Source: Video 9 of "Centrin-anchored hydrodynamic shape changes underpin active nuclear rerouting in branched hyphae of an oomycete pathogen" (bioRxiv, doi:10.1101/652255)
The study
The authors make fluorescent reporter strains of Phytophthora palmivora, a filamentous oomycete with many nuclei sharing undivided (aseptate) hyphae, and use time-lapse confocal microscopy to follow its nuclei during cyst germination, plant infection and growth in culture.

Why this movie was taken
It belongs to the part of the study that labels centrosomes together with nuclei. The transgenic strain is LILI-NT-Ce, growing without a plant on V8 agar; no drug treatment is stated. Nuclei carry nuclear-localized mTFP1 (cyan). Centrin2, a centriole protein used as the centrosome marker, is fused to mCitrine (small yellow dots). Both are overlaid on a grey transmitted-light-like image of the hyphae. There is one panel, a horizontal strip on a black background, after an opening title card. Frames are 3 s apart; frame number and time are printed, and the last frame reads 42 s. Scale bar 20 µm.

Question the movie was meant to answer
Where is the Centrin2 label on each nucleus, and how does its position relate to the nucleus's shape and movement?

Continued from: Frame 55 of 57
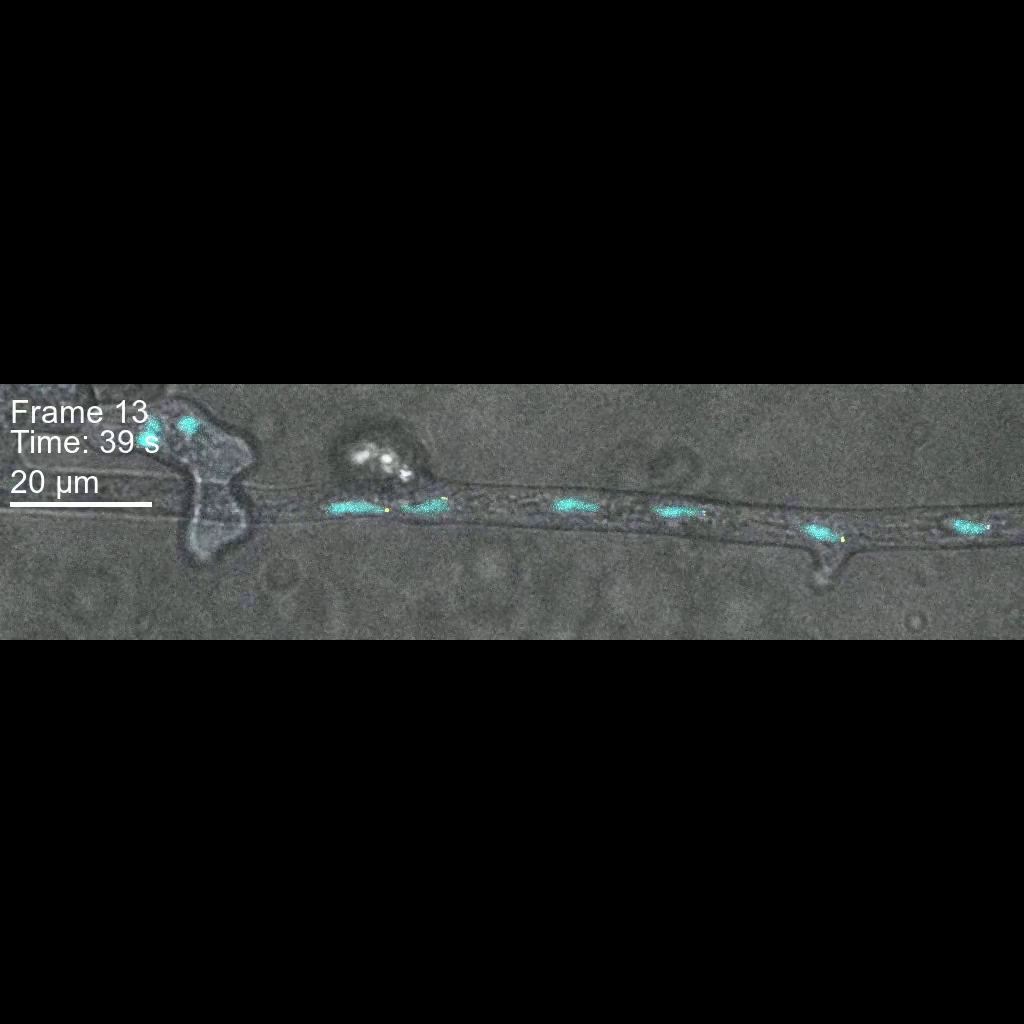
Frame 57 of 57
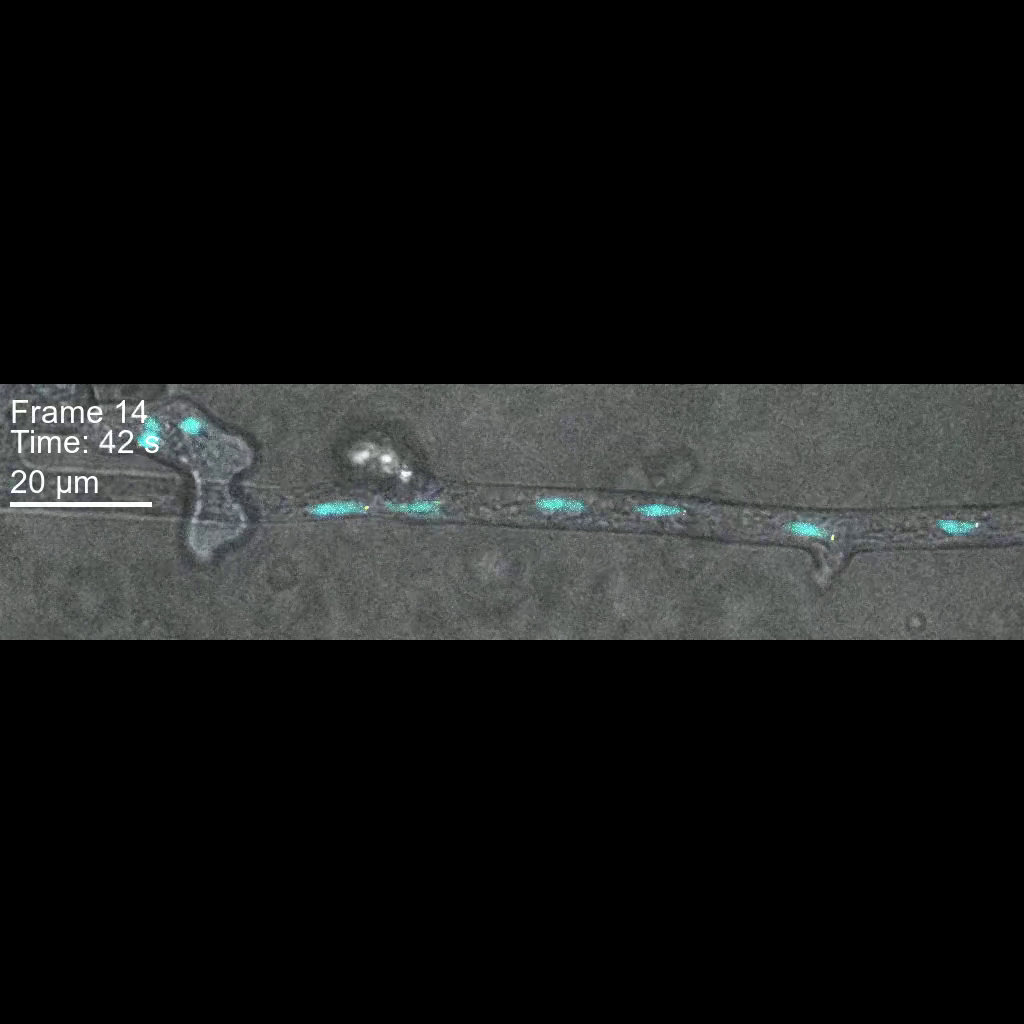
The nuclei are still being carried with Centrin2 at the rear in this last 3 s step, and stretching seems to return to the third nucleus. Its front advances about 2.2 µm but its rear and Centrin2 only about 1 µm, lengthening it from roughly 7 to 8 µm. This fits a rearward load that comes and goes, against an elastic nucleus, though the third is now dim and its ends are less certain.

The fifth eases the other way: its rear advances nearly 3 µm and its front just over 2 µm, so it shortens by about 0.5 µm and the narrow neck fills out into an even spindle, a partial recoil from its recent stretch. The second travels at a similar speed, about 0.8-0.9 µm/s, with its centrosome keeping up. The sixth has recovered to about 0.6 µm/s, but its rear and centrosome are still over the side-branch mouth.

Across the movie, visible centrosomes trailed their moving nuclei, arguing against simple towing by the centrosome. Cytoplasmic granules stream the same way at about 0.75-0.8 µm/s in mid-hypha, more slowly near the wall, so flow with centrosomal microtubule drag remains my best explanation. Microtubules were not labelled, so the drag is inferred, and motors elsewhere on the envelope remain possible.

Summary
*Phytophthora palmivora* moves many nuclei through one undivided hypha, and this movie shows a row of them in transit. From 3 s, six spindle-shaped nuclei lie in single file with Centrin2 at the same end. By 9 s they are clearly travelling away from that end, so their centrosomes trail. Between 9 and 42 s the second to sixth nuclei cover about 20-28 µm (0.6-0.85 µm/s on average). Cytoplasmic granules stream the same way at about 0.75-0.8 µm/s in mid-hypha and about 0.5 µm/s near the wall. Nuclei in the swollen structure shift by no more than about 2 µm.

The nuclei change shape repeatedly. The fifth recoils by 15 s, the fourth stretches toward its centrosome by 21 s, the fourth and second shorten by 27 s, the second lengthens again by 33 s, and the fifth stretches by 39 s and partly recoils by 42 s. The sixth slows over the side-branch mouth around 27-36 s, then speeds up, still crossing it at the end.

Shared cytoplasmic flow, which the granules show directly, with intermittent rearward load on centrosomal microtubules is my best explanation. Microtubules were not labelled, and motors acting elsewhere on the envelope remain possible. In the same study's Movie 8, nuclei look rounder under benomyl, a microtubule drug, than in the mock, which fits microtubules stretching them.

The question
The movie answers this partly. Position is clear: wherever Centrin2 is clearly detectable on a moving hyphal nucleus, it sits at or just beyond the rear end, as one dot or a close pair (frames 35, 43, 51 and 57).

The relation to shape is weaker. Several nuclei narrow toward Centrin2 and lengthen when that end lags (fourth, frame 43; second, frame 51; fifth, frame 55), but the third tapers forward, away from its centrosome, in frames 35 and 43.

The relation to movement is consistent but covers only one direction, in one hypha, for 42 s. It argues against forward towing by the centrosome and fits a load that holds the centrosome back against the stream, without showing the actual force. Some dots fade, probably by leaving focus.

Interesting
1. The nuclei travel at individual rates within the stream. From 9 to 42 s the gap between the fourth and fifth shrinks from about 17 to 14 µm, while that between the fifth and sixth grows from about 14 to 21 µm. The fifth briefly outpaces the granules (about 1 against 0.8 µm/s), and the sixth falls well below them. Local drag, position across the hypha or motors may modify shared transport. The spacing change is certain, its cause is not. Following granules right beside each nucleus, with and without microtubule or actin inhibitors, would test it.

2. The fourth nucleus carries two Centrin2 dots about 1.4 µm apart at 9 s, first across the hypha, then in line with its neck at 21 s. They could be a centriole pair or duplicated centrosomes. The turning could report a rearward load. Confidence is moderate to low. Super-resolution imaging with a mitotic marker and labelled microtubules would help.

3. The third nucleus has a forward taper, which suggests a second force site on the envelope, or confinement. Confidence is low. Imaging labelled actin and envelope proteins, or cutting ahead of the nucleus with a laser, could separate these.

